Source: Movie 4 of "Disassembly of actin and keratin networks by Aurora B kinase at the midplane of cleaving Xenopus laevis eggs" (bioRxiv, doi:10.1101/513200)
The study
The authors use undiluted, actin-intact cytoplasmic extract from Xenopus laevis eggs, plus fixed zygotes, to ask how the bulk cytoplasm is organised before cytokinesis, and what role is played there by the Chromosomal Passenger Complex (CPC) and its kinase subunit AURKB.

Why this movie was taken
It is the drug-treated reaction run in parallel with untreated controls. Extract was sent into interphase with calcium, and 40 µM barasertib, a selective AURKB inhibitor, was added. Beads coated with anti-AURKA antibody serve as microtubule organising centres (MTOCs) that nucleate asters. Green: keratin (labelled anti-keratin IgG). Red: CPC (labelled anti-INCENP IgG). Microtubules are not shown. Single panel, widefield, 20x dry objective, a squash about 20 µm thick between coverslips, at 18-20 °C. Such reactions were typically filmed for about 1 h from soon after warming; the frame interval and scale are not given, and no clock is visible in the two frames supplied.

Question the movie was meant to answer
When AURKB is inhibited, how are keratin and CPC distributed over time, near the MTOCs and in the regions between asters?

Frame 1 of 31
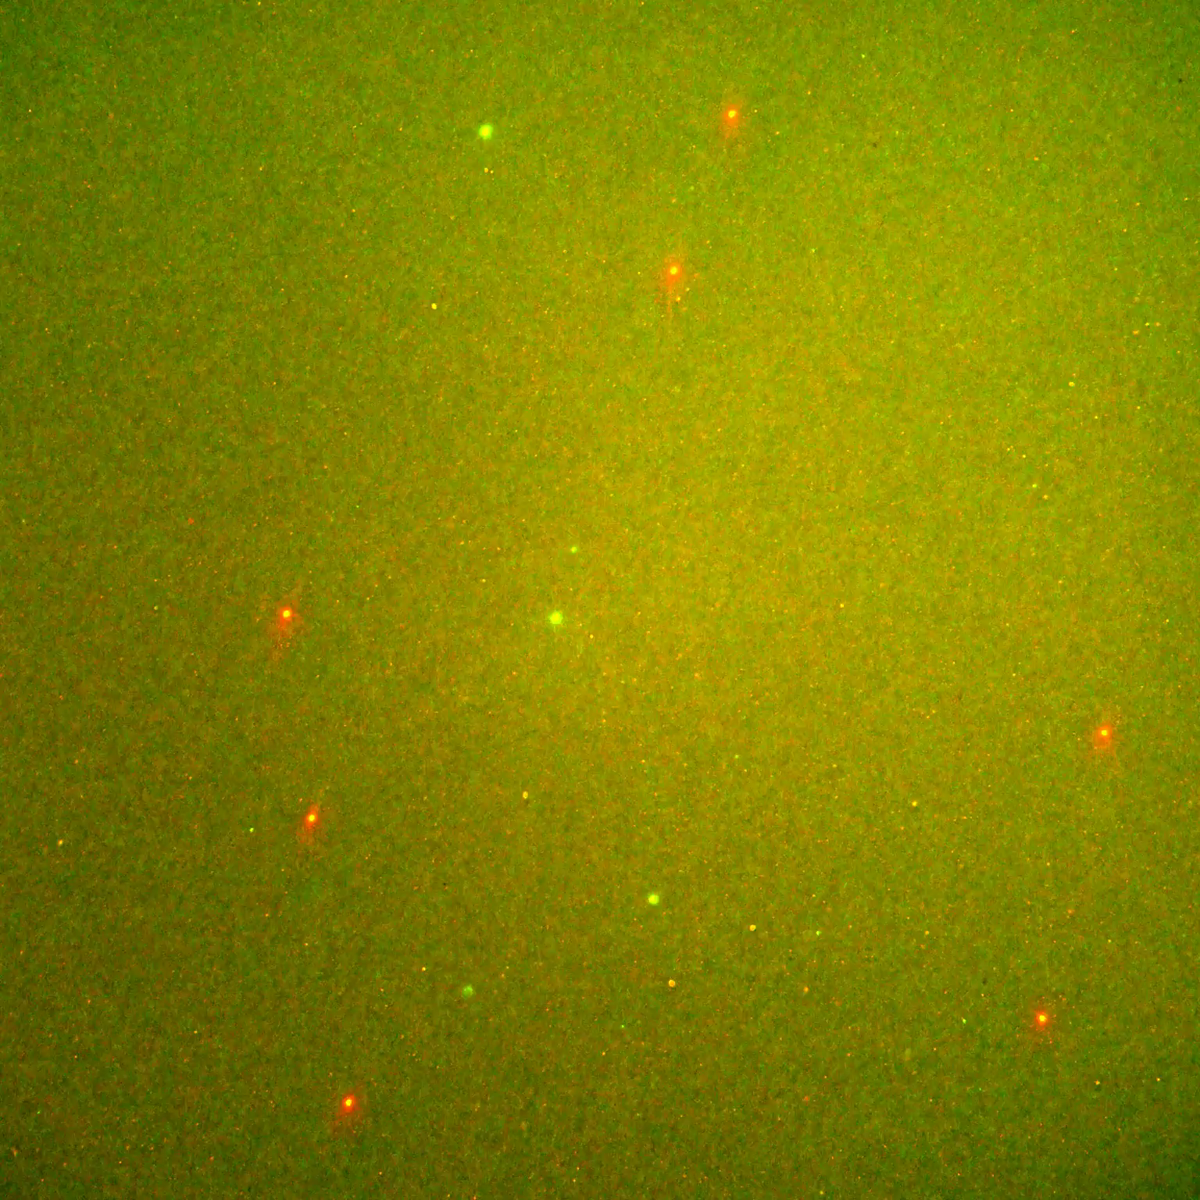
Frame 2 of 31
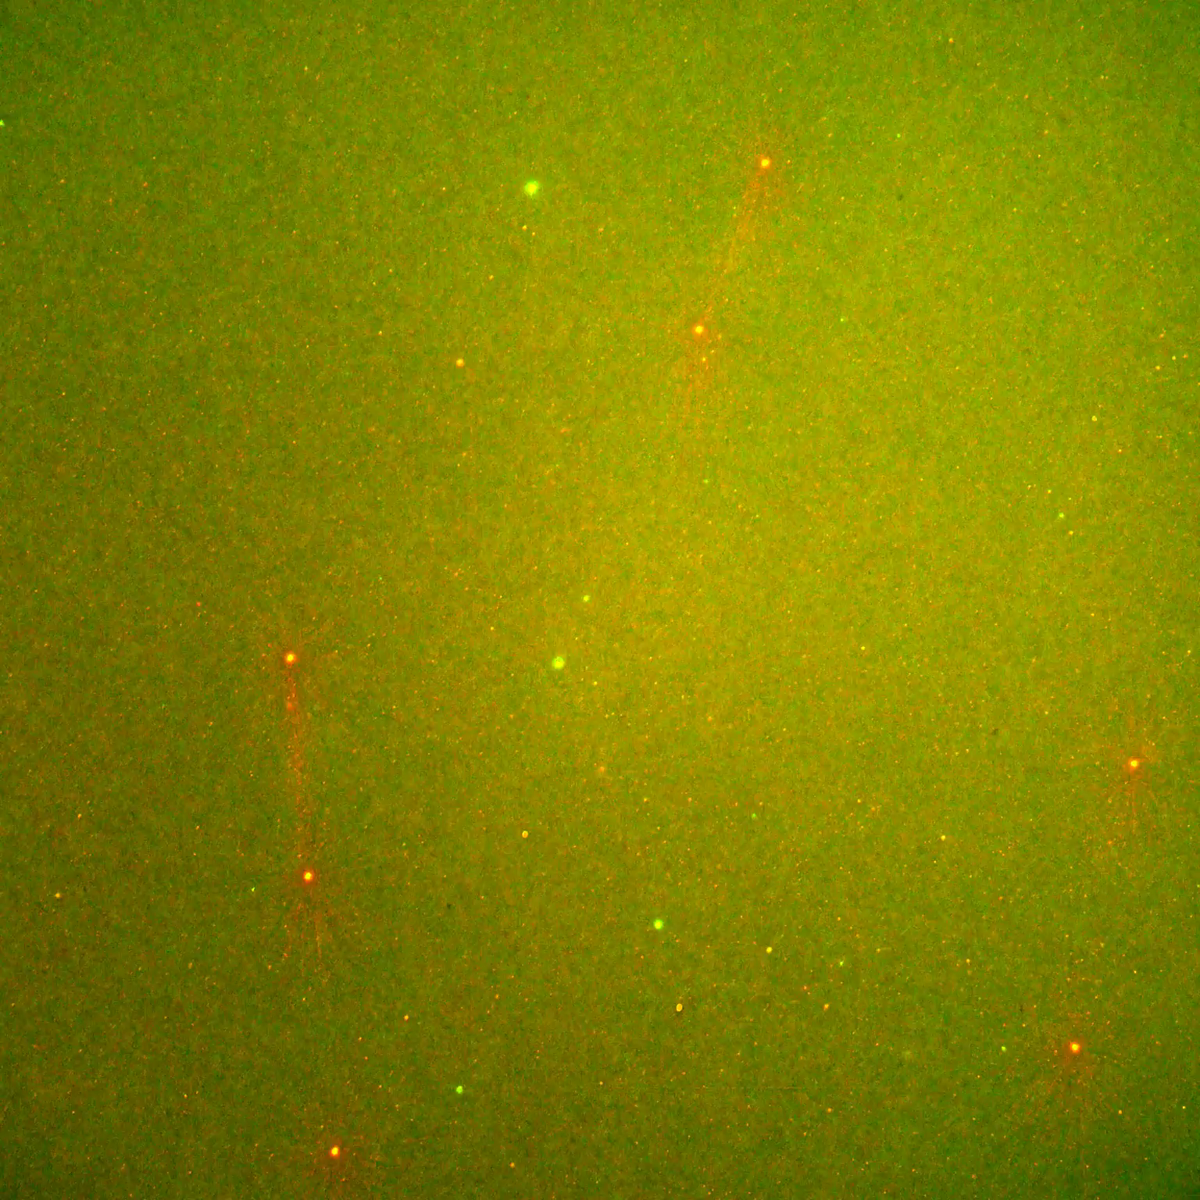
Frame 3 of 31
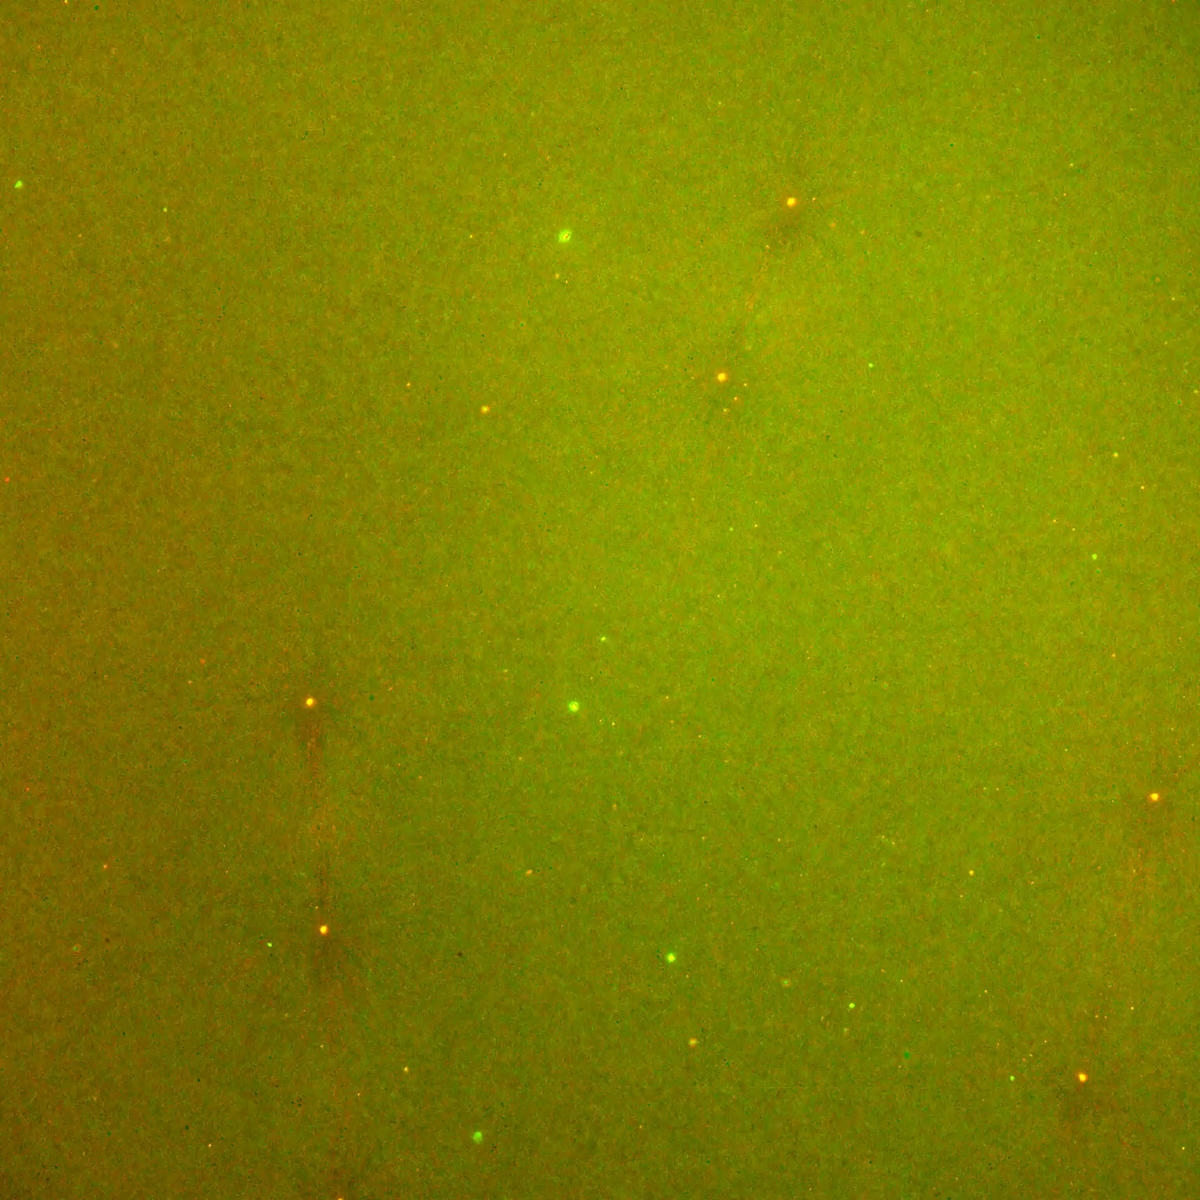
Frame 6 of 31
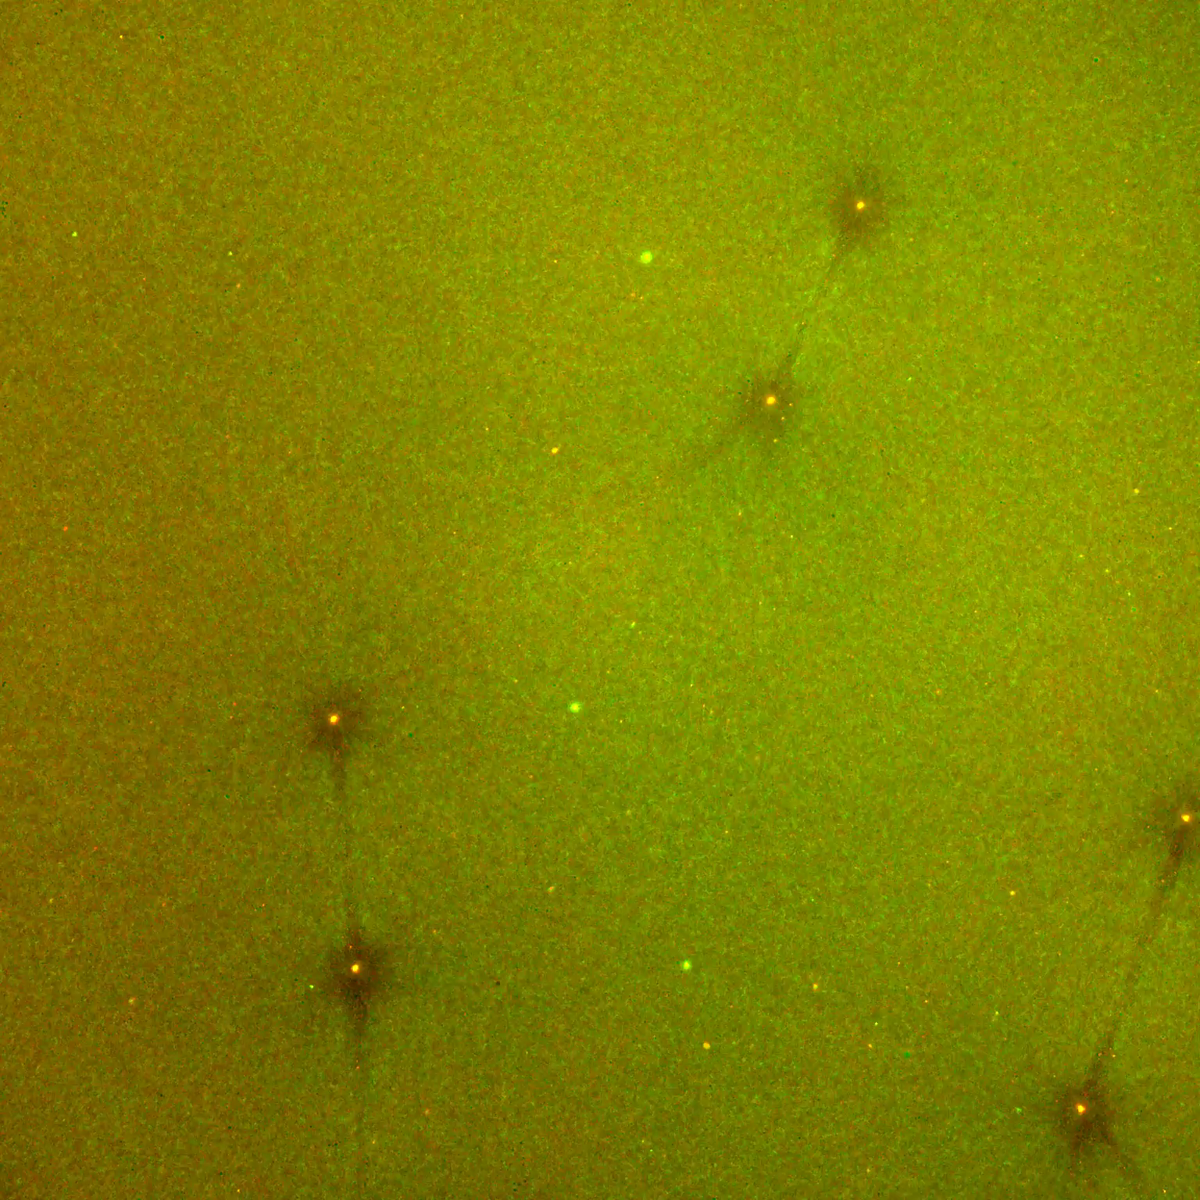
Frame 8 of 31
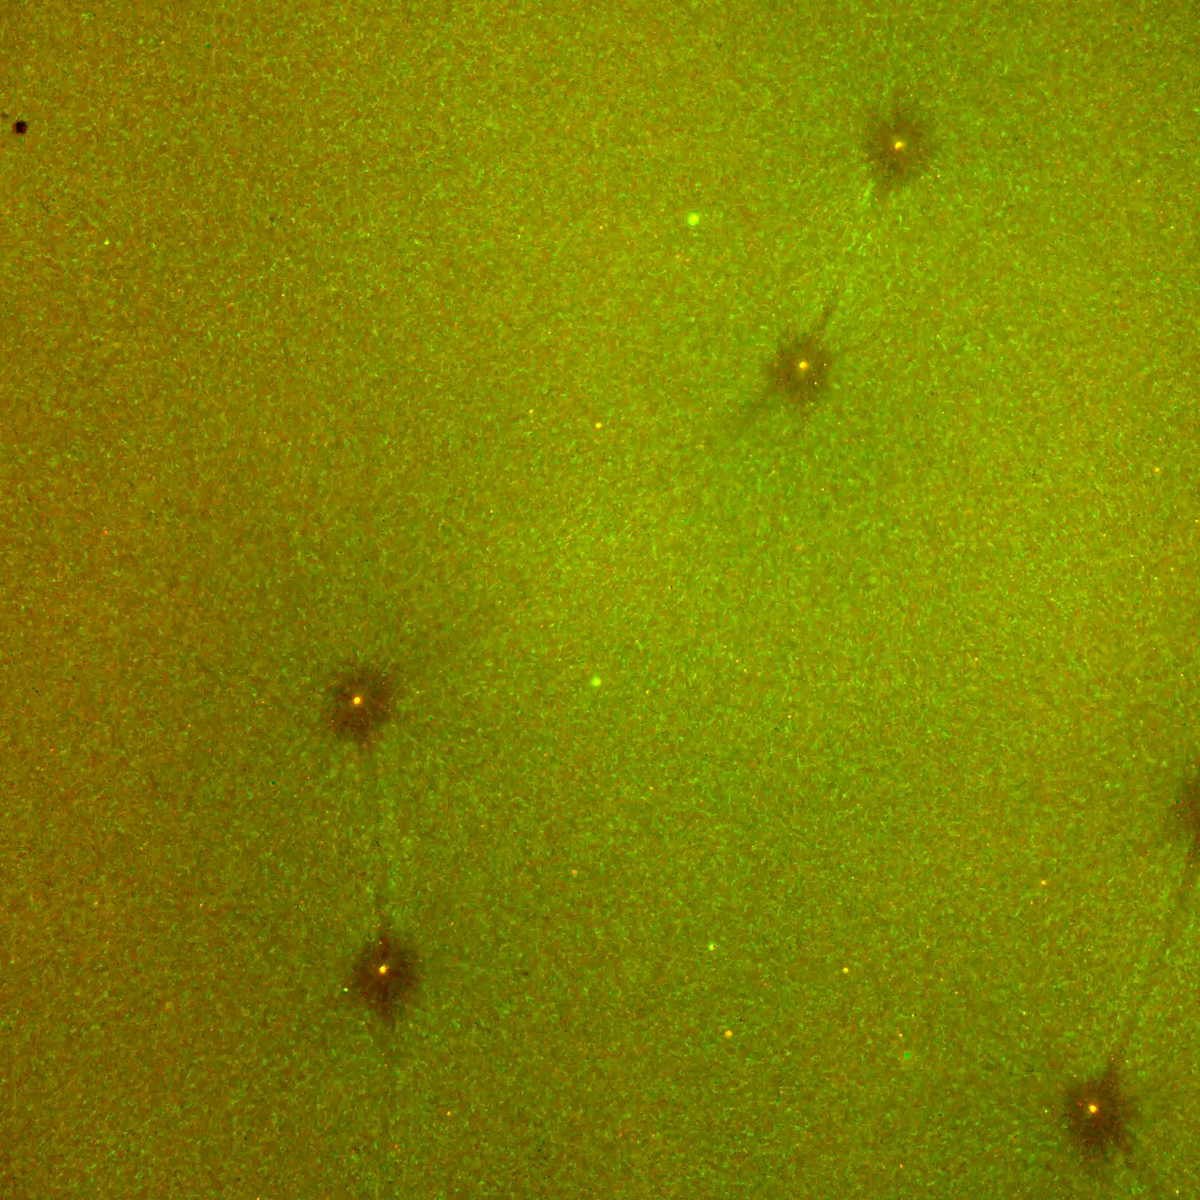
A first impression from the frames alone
Asters that start at different spacings converge on nearly the same spacing. Seen: read roughly from the contact sheets, the upper pair's spacing is about 0.78 of the left-hand pair's at frame 1, yet both end almost equal. The closer a pair starts, the more it opens. By frame 6 the upper pair gains about 30%, the left-hand pair about 20%, and the right-hand pair, which starts widest, only about 8%. The lower left-hand aster and the MTOC below it start near the final spacing and look little changed when that aster re-enters around frames 11-18. The left-hand pair overshoots slightly and closes, while the upper pair keeps opening. Known: dynein and actomyosin move neighbouring asters apart in similar extract. Inference: aster interaction may have a preferred distance set by aster radius, microtubule overlap or the keratin-poor core, and may not need AURKB activity. The notes treated the separation and its stop as separate events and did not note this common endpoint.

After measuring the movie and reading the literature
Close asters separate despite Aurora B inhibitor
In two fields of frog-egg extract given an Aurora B inhibitor, all three pairs of microtubule asters that began close together moved about 65-90 µm farther apart, but pairs did not settle at one common distance.

Tests that came out against the finding or could not be run come first. The idea of a common spacing rests on 2 of 2 pairs that stay in view; the other 2 of 4 named pairs leave. The right-hand pair was still opening at the spacing where the left pair stopped and then shrank. In a second barasertib field distances end at 272, 370, 389 and 458 µm. Kinase activity and motors could not be tested.

The basic measurement holds. In Movie 4 the upper pair opens from 127 to 215 µm, the left pair from 157 to 236 and back to 221 µm (scale and 2 min/frame from Fig 2C). Gains by frame 6 are 29%, 21% and 5.5% from closest to widest. Tracers away from the asters show that bulk flow explains about a fifth of the upper pair's opening and almost none of the left pair's, though the early fits are rough. At equal spacing the pairs move at different speeds, 11.7 against 6.5 px per frame near 228 px.

Across both barasertib fields, 3 of 3 close pairs open by 64-88 µm, and 7 of 9 neighbour distances grow. Gain falls with starting distance (rho -0.70), yet final distance still follows starting distance (rho 0.92). Closer pairs open more, but differences shrink rather than vanish. My single control field did not show the trend significantly (rho -0.45, p 0.26).

The rule itself is known: in the same extract without drug, initially closer MTOCs move farther apart and become more regularly spaced, by dynein and actomyosin (PMC7759381). That paper adds that an AURKB inhibitor completely blocked MTOC movement, data not shown. What is left as new is the disagreement: here close pairs move under 40 µM barasertib. Fig 2C displays this field without comment, and the text and legends searched give no measurement.

This does not show that Aurora B is dispensable. A CPC-labelled line joins both close Movie 4 pairs at 8 min and is gone by frame 4 (red +30 and +25 over flanks). In the second field a midline signal of about 2 SD is inconclusive. Peak speeds of 5.0 and 4.1 µm/min are at or below two control pairs at 5.1 and 8.0, so partial slowing is possible.

Seen: the separation, its rough dependence on starting distance, its failure to share an endpoint. Untested: cause, residual kinase activity, generality beyond two fields of one parallel experiment. Best reading: ordinary separation with a coincidental match of two endpoints. Decisive test: many bead pairs across barasertib doses with a kinase readout.

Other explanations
1. Preferred distance set by radius, overlap or core (reader): about 10%. For: 215 and 221 µm in 2 pairs. Against: unequal speeds at equal spacing; the right pair opens where the left stops; 2A closest pair ends at 272 µm.
2. Residual Aurora B/CPC activity starts the motion: about 45%, compatible with the main reading. For: a CPC-labelled line joins both close pairs at f2 (red +30 and +25 over flanks, SD 5-7.5), near +7 at f3, gone by f4, although the legend says CPC is absent; the left pair is fastest at f1-2. In 2A/2B a faint midline red signal at the second frame (+5.6, SD 2.7; +4.5, SD 2.5) is about 2 SD: inconclusive, so 2A does not exclude this rival. Against: upper pair is fastest at f6, after the line is gone.
3. Antiparallel microtubule bundles push the pairs apart: about 35% as a contributor. For: straight bridges in Fig 2C EB1 at 8 min and keratin-poor lines at f4-6. Against: no perturbation here.
4. Bulk squash flow alone: about 5%. For: strong drift; explains about 20% of the upper pair's opening. Against: explains almost none of the left pair's.
5. Zoom or splice: excluded by mixed signs of gap change and agreement with Fig 2C times.

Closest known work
NEAREST: PMC7759381 (opened; Pelletier, Field, Mitchison and colleagues 2020). Same bead-aster extract: initially closer MTOCs move farther apart, maximum speed falls with initial distance, spacing becomes more regular; dynein plus actomyosin. Left as new: 3 of 3 close pairs still open in barasertib, whereas that paper says AURKB inhibition 'completely blocked MTOC movement (not shown)'.
PMC13640693 (passages opened; 2026 preprint): Aurora B fluidises the midplane and myosin-II flow separates asters; in cycling extract full barasertib gives no spindles or centrosome separation. Different stage; no bead pairs.
PMC10911390 (passages opened): Drosophila explant aster pairs separate to a steady distance that partitions available space; same kind, other organism.
PMC10627822 (passages opened): dynein-dependent centrosome spacing in C. elegans; same kind, other organism.

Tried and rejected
Missing tests first: kinase activity, dynein/actomyosin/kinesin inhibition and controlled start spacings cannot be tested from these files. Flow correction was rerun with discrete tracers: usable as a bound, rough before f7; the first attempt by patch correlation was unreliable early.
- Common endpoint as a rule: rejected (2A, right-hand pair).
- Speed as a single function of spacing: rejected.
- Speeds equal to control: not supported. Barasertib peaks are 5.0 and 4.1 µm/min in Movie 4 (4-min windows); control pairs reach 5.1 and 8.0 and gain 97 and 169 µm. The 2A peak of 6.8 comes from jittery tracking and is not used. Partial slowing by the drug is therefore possible.
- Third-bead spacing after f11: discarded, bead not visible.
- Upper-pair tracks lost at f11 were redone; the 2A bead C jump was corrected by eye.
- The 8-48 min caption as a clock: replaced by about 2 min/frame from matching Fig 1B (inference). 2A closest pair ends at 314-321 px in two trackings, i.e. 266-272 µm.

